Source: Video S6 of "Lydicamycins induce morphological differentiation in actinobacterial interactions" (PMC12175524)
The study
The authors grow pairs of soil actinobacteria side by side on agar and ask whether compounds diffusing from one colony affect the development of its neighbour. They use timelapse photography, mass spectrometry imaging, mutants and transcriptomics.

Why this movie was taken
It tests the role of lydicamycins, antibiotics made by Streptomyces sp. P9-2B2. Here P9-2B2 is the mutant lyd60STOP, with a stop codon in the first core lydicamycin synthase gene, grown with wild-type Kitasatospora sp. P9-2B1. Spores (10 µl each) were spotted 1.5 cm apart on potato dextrose agar at 30°C. One whole plate is filmed in colour, without fluorescent markers; the handwriting appears mirrored. A paper figure of this pairing puts P9-2B2 left and P9-2B1 right; the movie is probably the same, but its labels do not settle this. In P9-2B1, substrate hyphae are pale or yellow, aerial hyphae white and spores greenish grey. Methods give one image per hour and the caption a 10-day period, but there are only 156 frames, so exact timing is uncertain. No clock or scale bar.

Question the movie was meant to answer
How do the two colonies grow and change in colour and surface when P9-2B2 cannot make lydicamycins, and does any change in P9-2B1 depend on the side facing its neighbour?

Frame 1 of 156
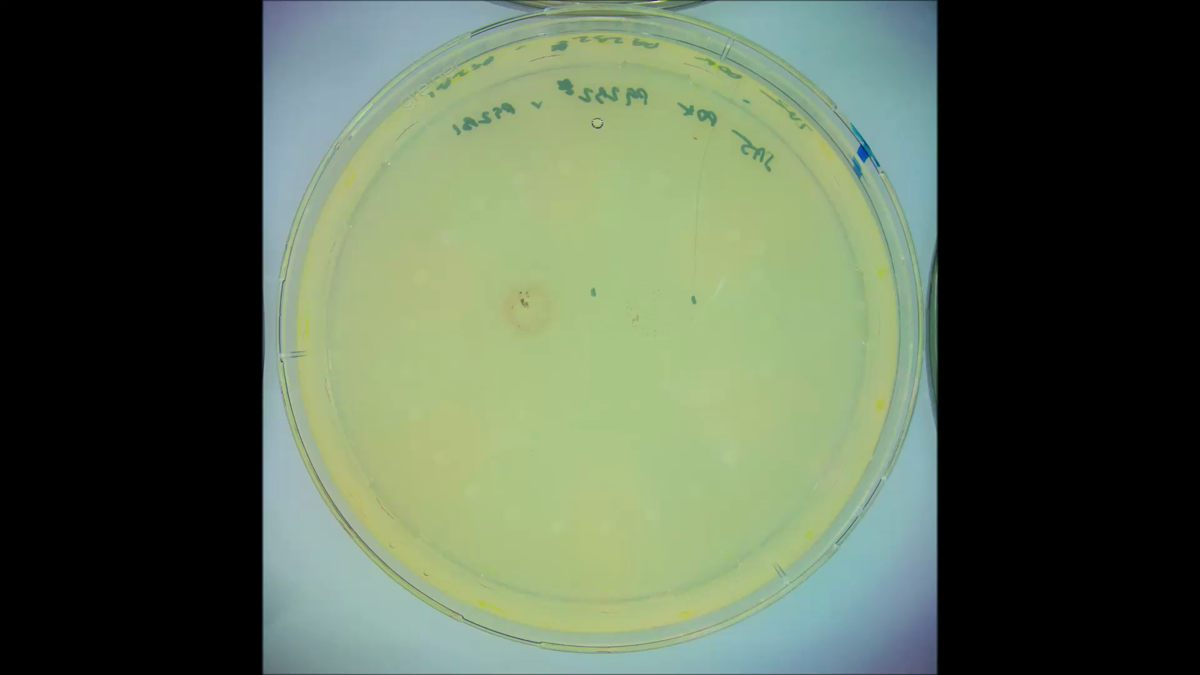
Two filamentous soil bacteria have been placed as separate spore inocula on one agar plate: a Streptomyces mutant, P9-2B2 lyd60STOP, and wild-type Kitasatospora P9-2B1. In such actinobacteria, spores germinate into hyphae that extend at their tips and branch into the agar as a feeding substrate mycelium. Later, often as nutrients run short, aerial hyphae break the surface and divide into spore chains. Antibiotic production is commonly tied to this switch, and secreted compounds can diffuse to a neighbour before the colonies touch.

The stop codon should truncate the first core lydicamycin synthase, so P9-2B2 should grow without releasing lydicamycins, while its other metabolites and nutrient competition remain. If P9-2B1 still develops differently on its facing side, something other than lydicamycins must contribute; attributing a lost effect to them requires the wild-type pairing.

Neither strain has yet built a recognisable colony. One inoculum is a faint tan disc with a darker rim and a few dark clumps, the other only scattered specks, probably dried spore suspension and aggregates. The tan disc may hold more or darker spores, but early growth cannot be excluded. No white aerial mycelium shows, germination is unresolvable at this scale, and the labels leave strain identity provisional.

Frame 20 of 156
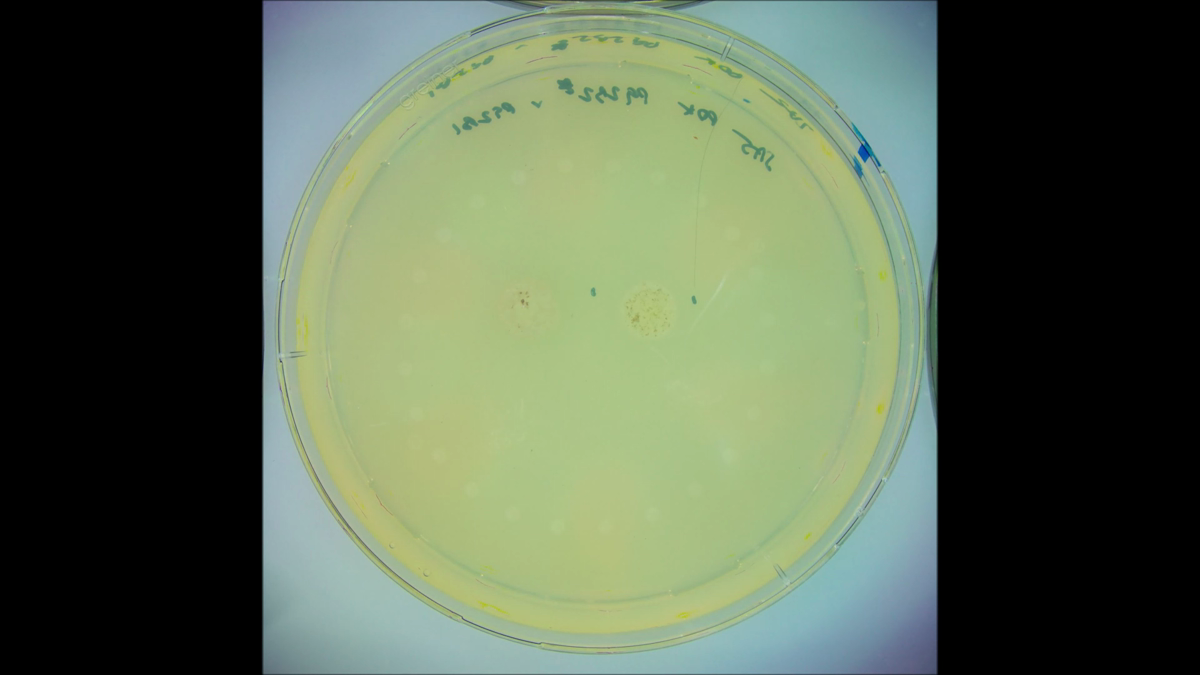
Both strains are now probably moving from spores to vegetative hyphae, at different visible rates. In the right inoculum, biomass hardly changes at first, then specks multiply across the spot and merge into a pale, finally yellowish, granular disc. This fits spores or clumps germinating throughout the drop, with a lag followed by accelerating growth as hyphae branch. Its colour suits P9-2B1 substrate mycelium and favours the published left-right order, without proving it.

The left inoculum, presumably P9-2B2 lyd60STOP, instead loses its tan tint and dark rim, most clearly by the end, leaving a paler, faintly granular film around unchanged dark clumps. Its early tan ring was therefore more likely deposited spores than growth; germination, or thin new hyphae covering the spores, could explain the fading.

Growth is still largely within the original drops, with no white aerial mycelium evident. The right disc shows no clear difference on its facing side, so there is no evidence yet of a neighbour's influence.

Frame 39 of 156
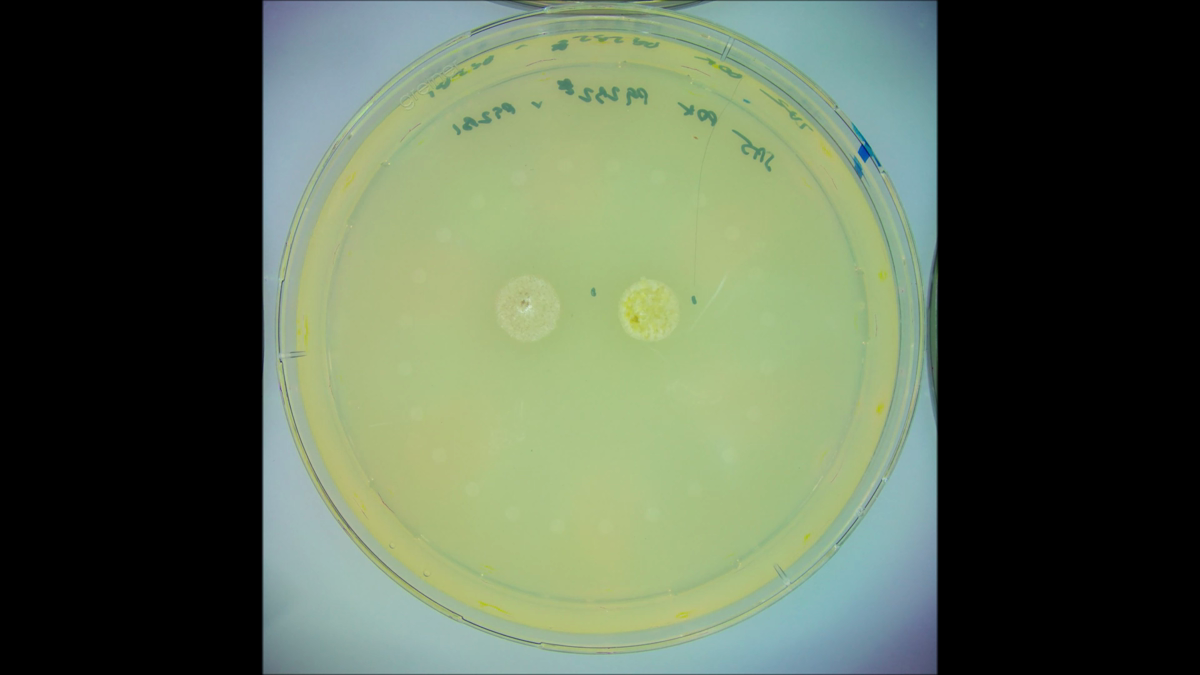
Both strains are now confluent colonies, probably still mostly vegetative mycelium. The left colony, presumably P9-2B2 lyd60STOP, overtakes its neighbour early: its film thickens into an opaque, whitish, matte lawn, then creeps outward slowly. This supports the earlier idea that new hyphae were covering the tan spores. The pale lawn could be mistaken for aerial growth, but the same mutant grown alone makes a similar lawn (companion Video S8) and shows a distinct white edge only much later, whereas wild-type P9-2B2 alone whitens by a similar frame (Video S7). Growth without lydicamycins is robust, then, but aerial development may be slow.

In presumed P9-2B1, hyphae fill the spaces between specks to make a yellow lawn. The yellow then strengthens gradually while whitish patches and a pale rim appear, suggesting thicker, pigmented substrate mycelium surrounded by thinner or younger hyphae.

The pale rim forms on all sides. Pigment builds first in the facing half, which is clearly yellower by the end, but that half also holds the largest dark clump, so uneven inoculum could explain this as well as a diffusing compound. The colonies remain well separated.

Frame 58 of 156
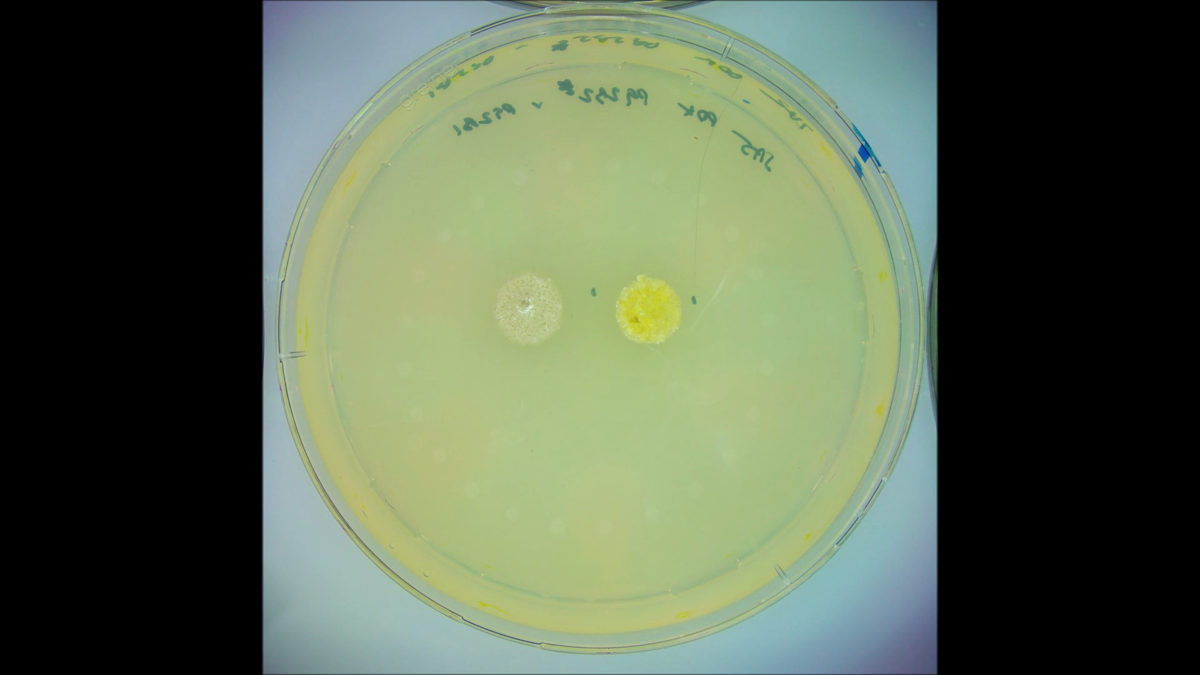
Presumed P9-2B1 is thickening and pigmenting its mycelium faster than it spreads. Yellow deepens steadily from the centre and fills the formerly whitish patches, leaving a narrow, lobed pale rim where the hyphae are probably youngest. An expanding aerial layer should have whitened the surface instead, so the patches were probably thinner or less pigmented substrate mycelium. The pigment may be a secondary metabolite made as the hyphae age, and most of it stays with the cells. The agar between the colonies has nevertheless become slightly darker and yellower while agar far from them has not, so one or both strains are probably releasing something coloured or altering the medium.

The facing half, yellower earlier, is now only a little ahead, favouring uneven inoculum or timing over a lasting neighbour effect. The pale rim still runs all round.

Presumed P9-2B2 lyd60STOP creeps outward slightly and its lawn becomes more mottled, probably from uneven thickening, but it shows no major transition. The gap remains open, with neither facing edge visibly held back.

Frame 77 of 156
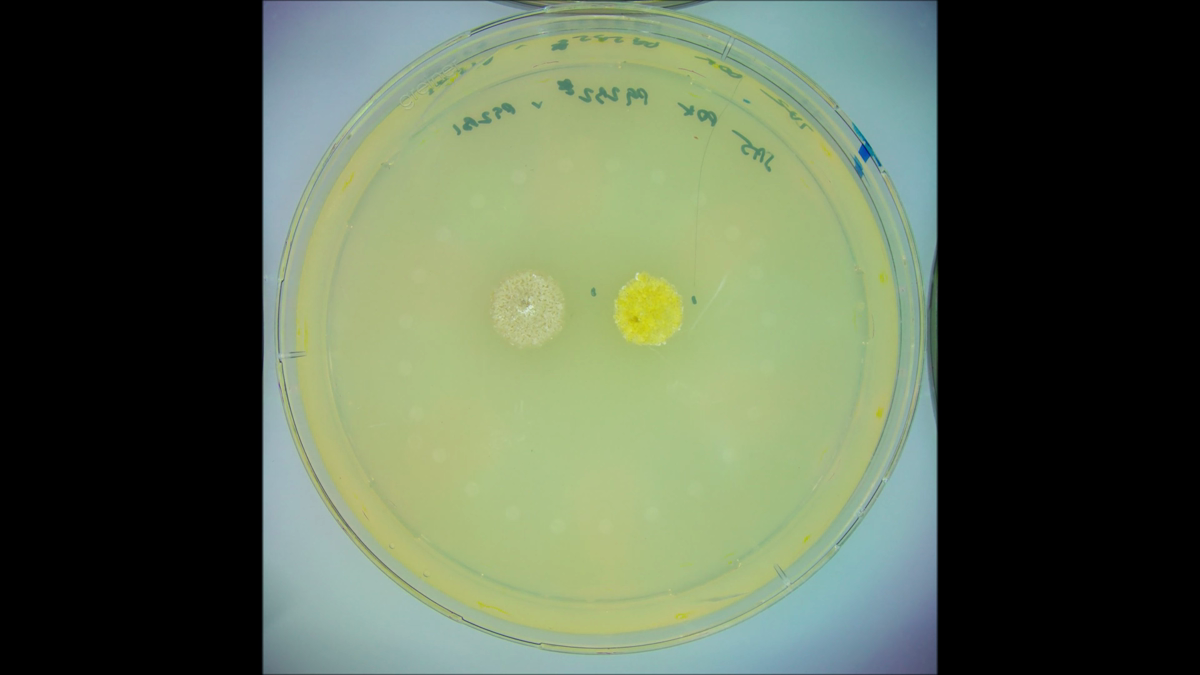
Presumed P9-2B1 is probably raising its first aerial hyphae, at isolated points on its edge. On the upper lobe, the side nearer its neighbour turns from pale yellow to white soon after the interval begins (about frame 62) and brightens until about frame 74, while the rest of the lobe yellows. A smaller white bead brightens late on the lower margin, toward the far side. Their slow whitening at fixed places favours aerial tufts over passing glare, though single hyphae cannot be resolved. No white layer spreads inward and no greenish-grey spores are evident.

Elsewhere the margin extends only slightly while yellow pigment advances into the formerly pale rim, which is therefore mostly young substrate mycelium that colours as it ages.

Presumed P9-2B2 lyd60STOP also widens slightly, and its lawn becomes more coarsely pitted, probably through uneven thickening. The colonies are still well apart. P9-2B1 pigments and expands on its facing and far sides alike, and its white points are on the upper and lower margins, so no directional neighbour effect is apparent yet.

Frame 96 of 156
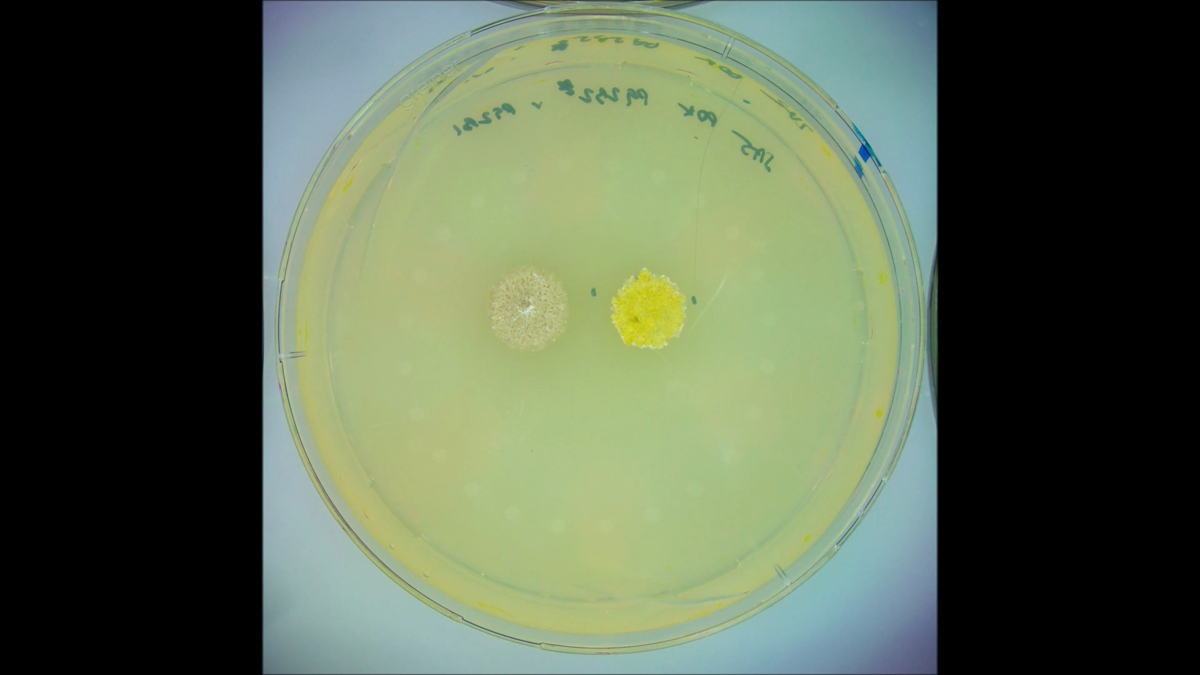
Presumed P9-2B1 is probably making its first spores, at one small spot. The white tuft beside the upper lobe dims from about frame 86 and turns grey in place by frame 96, while the lobe next to it stays yellow. White turning to grey at one fixed place fits aerial hyphae maturing into spores; in Streptomyces coelicolor, colonies turn grey as aerial hyphae form pigmented spores [PMC3878966]. The bead on the lower margin is still white, and pale to white flecks now line much of the edge, including the side facing the neighbour. No aerial layer covers the interior.

The colony widens slightly and its edge becomes more deeply scalloped as former edge lobes turn yellow, suggesting that groups of branching substrate hyphae advance at unequal rates and pigment as they age.

Presumed P9-2B2 lyd60STOP also creeps outward, and its pitted lawn looks a little tanner, perhaps from ageing or pigmented mycelium. Its growth without lydicamycins has not produced a clear directional response in P9-2B1, whose facing edge extends and pigments much like the rest. The colonies remain separate.

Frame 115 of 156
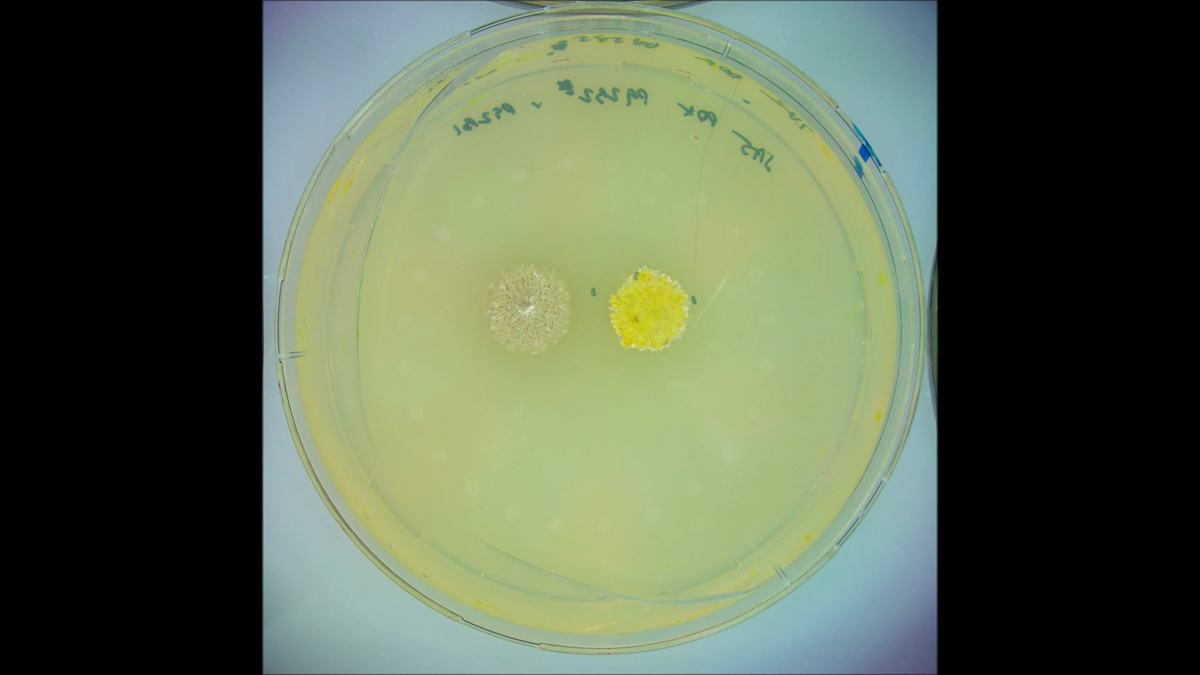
Presumed P9-2B1 is probably sporulating, but only in small sectors of its margin. The grey patch beside the upper lobe steadily darkens, and the white bead on the lower margin, toward the side away from the neighbour, turns grey from about frame 100. A second tuft greying in place strengthens the reading of aerial hyphae maturing into greenish-grey spores and makes it likely that some of the surrounding white flecks are aerial growth too. The interior stays yellow, while the scalloped edge creeps outward, its pale flecks become more continuous, and a thin pale fringe begins to spread over the agar on the lower far side.

Because the two clearest grey patches are on the upper and lower margins rather than one facing flank, they give no clear sign of a directional neighbour effect.

Presumed P9-2B2 lyd60STOP also spreads slightly, keeping its coarse, tan-white surface and separate position. Meanwhile the agar edge continues to pull inward from the dish wall, indicating drying; water loss, along with nutrient depletion, could be contributing to late development in both colonies.

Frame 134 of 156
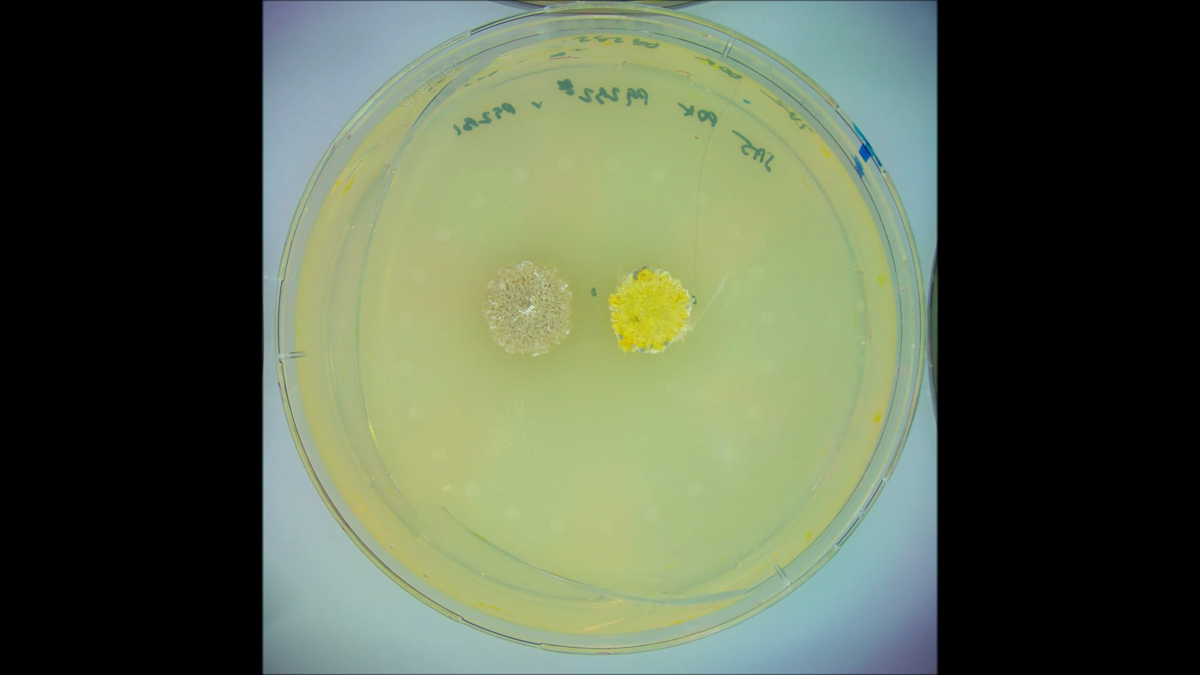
Presumed P9-2B1 is sporulating in more of its margin: the grey patch beside the upper lobe darkens, fresh grey appears over the top of that lobe, and more grey patches emerge among pale flecks along the lower margin, again where white growth stood before. The interior remains yellow, so the change is still restricted to edge sectors. Thin pale fringes spread over the agar on the lower far side and, newly, at the upper facing corner, where hyphae are probably youngest, while a lobe at the lower facing corner becomes a deeper yellow-orange and pushes outward.

A weak asymmetry now qualifies my earlier reading. The middle of the facing edge stays yellow and scalloped, advances little and lacks clear grey, although grey reaches its lower corner. Nutrient depletion between the colonies or a compound other than lydicamycins could contribute, but chance sectoring is equally plausible.

Presumed P9-2B2 lyd60STOP widens slightly all round, including toward its neighbour, and becomes greyer and more coarsely pitted. White flecks now become obvious around its rim. The same mutant grown alone develops a white marginal band (Video S8), so these are probably its own late aerial hyphae rather than a response to P9-2B1. The colonies remain separate.

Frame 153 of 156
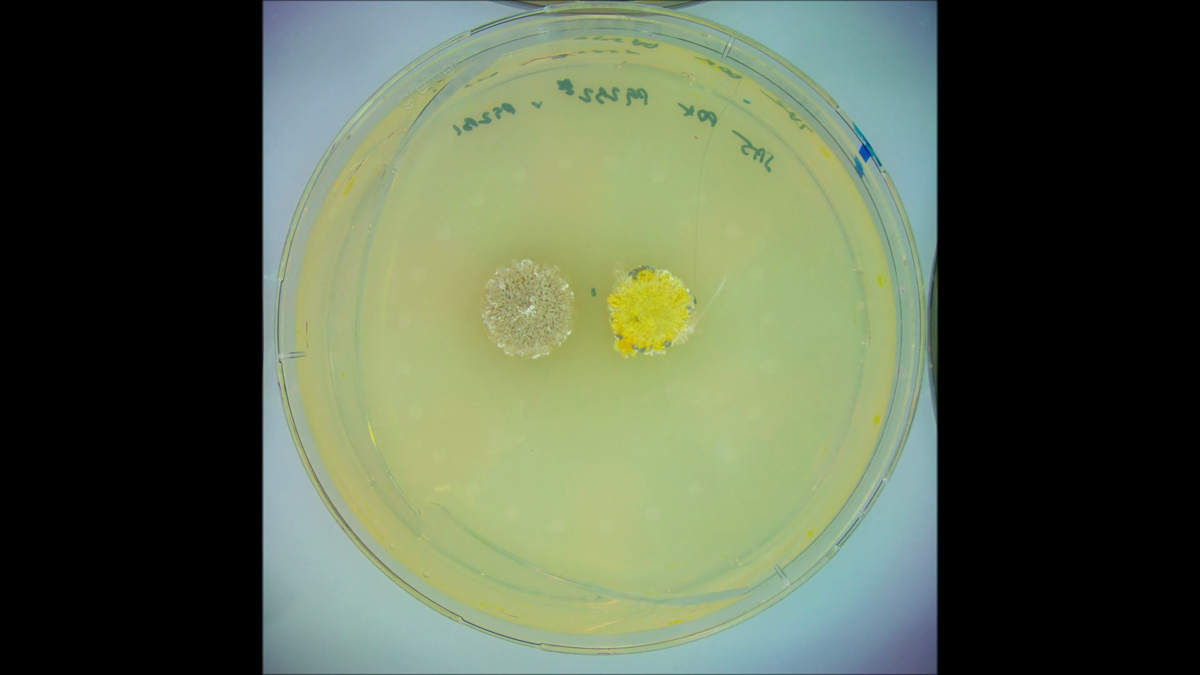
Presumed P9-2B1 is probably carrying sporulation further round its margin. Grey gradually extends into an arc over the upper lobe, and patches along the lower margin become more distinct, consistent with spores maturing on aerial hyphae. Small grey flecks now also appear on the lower half of the facing edge, weakening the asymmetry I noted earlier: this side may simply have lagged, and its development is not blocked. The interior remains yellow. The yellow-orange lobe at the lower facing corner keeps pushing outward and the pale fringe at the upper facing corner grows denser, so vegetative growth continues toward the neighbour too.

Presumed P9-2B2 lyd60STOP widens slightly and turns from tan to greyer, with more white points at its rim, probably aerial hyphae that remain far short of a full white layer.

Without lydicamycins, no strong side-dependent response is evident in P9-2B1. Beside wild-type P9-2B2 (Video S1), P9-2B1 instead whitens first on its facing side and the white sweeps across the yellow colony. That contrast supports lydicamycins, or something depending on them, as the cause of the sweep.

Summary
Both actinobacteria grow as branching hyphae that feed in the agar and can later raise aerial hyphae that form spores. Frame order is certain but hours are not: the first and last four frames are repeats, so frame 39 could be about 35 hours after the start at the stated interval, or nearer 56 if the movie spans 10 days. By frame 39 both inocula had become confluent lawns. Presumed P9-2B2 lyd60STOP made a matte whitish colony first, so growth without lydicamycins was robust. Presumed P9-2B1 lagged, then built substrate mycelium whose yellow pigment filled the disc by frame 77 and followed the margin outward. Taking the inoculum spacing as 1.5 cm, both colonies widened from roughly 8 mm at frame 39 to 11–12 mm at frame 153 without touching. From about frame 62, isolated points on the P9-2B1 margin turned white; two then turned grey in place (by frames 96 and 110), as expected if aerial hyphae matured into spores. Grey spread in marginal sectors to frame 153 while the interior stayed yellow. P9-2B2 became greyer and coarser, with white rim flecks late.

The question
This movie answers it well when set beside the wild-type pairing. Here P9-2B1 turns yellow slightly earlier in its facing half (frame 39), nearly evens out by frame 77, and then sporulates only in scattered marginal sectors: first beside the upper lobe, next on the lower margin, and last on part of the facing edge. Beside wild-type P9-2B2 (Video S1), all three P9-2B1 colonies also yellowed earlier on the facing side, but then turned white from that side, the far side following about 15–30 frames later, until the whole colony was white to grey. No such sweep occurs here, although P9-2B1 stays yellow for over 75 frames after filling with pigment. This supports lydicamycins, or something depending on them, as the trigger of facing-side aerial development, while the early yellow bias may not need them. Limits are one colony pair, different lighting and spacing, uncertain hours, and no P9-2B1 grown alone. Strain positions are inferred, but the left colony resembles the mutant grown alone (Video S8) and the yellow one resembles P9-2B1 in Video S1.

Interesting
1. P9-2B1 sporulates in marginal sectors while its older centre stays yellow (frames 96–153). Age alone does not explain this; local drying, aeration or genetic sectoring might. I am confident of the pattern, and fairly confident of sporulation because white tufts turn grey in place. Electron microscopy, constant humidity and replating from both zones would test this.

2. A deeper yellow-orange lobe grows from P9-2B1's lower facing corner (frames 115–153). It could be a variant with altered metabolism, or a response to its neighbour. The lobe is clear but its cause is not, from one colony. Subculture and sequencing would test for a variant; replicates and mass spectrometry imaging would test a response.

3. The agar around P9-2B2 and in the gap darkens steadily, detectably by frame 58, while distant agar does not. The mutant alone also darkens its agar (Video S8), and wild type alone does so far more (Video S7). The mutant therefore probably releases a brownish pigment without lydicamycins, but less of it; it also whitens much later than wild type, so both differences could reflect slowed development of the mutant itself. My confidence is moderate, since inocula differed. Matched inocula, adding lydicamycin back and extraction of the agar would test it.

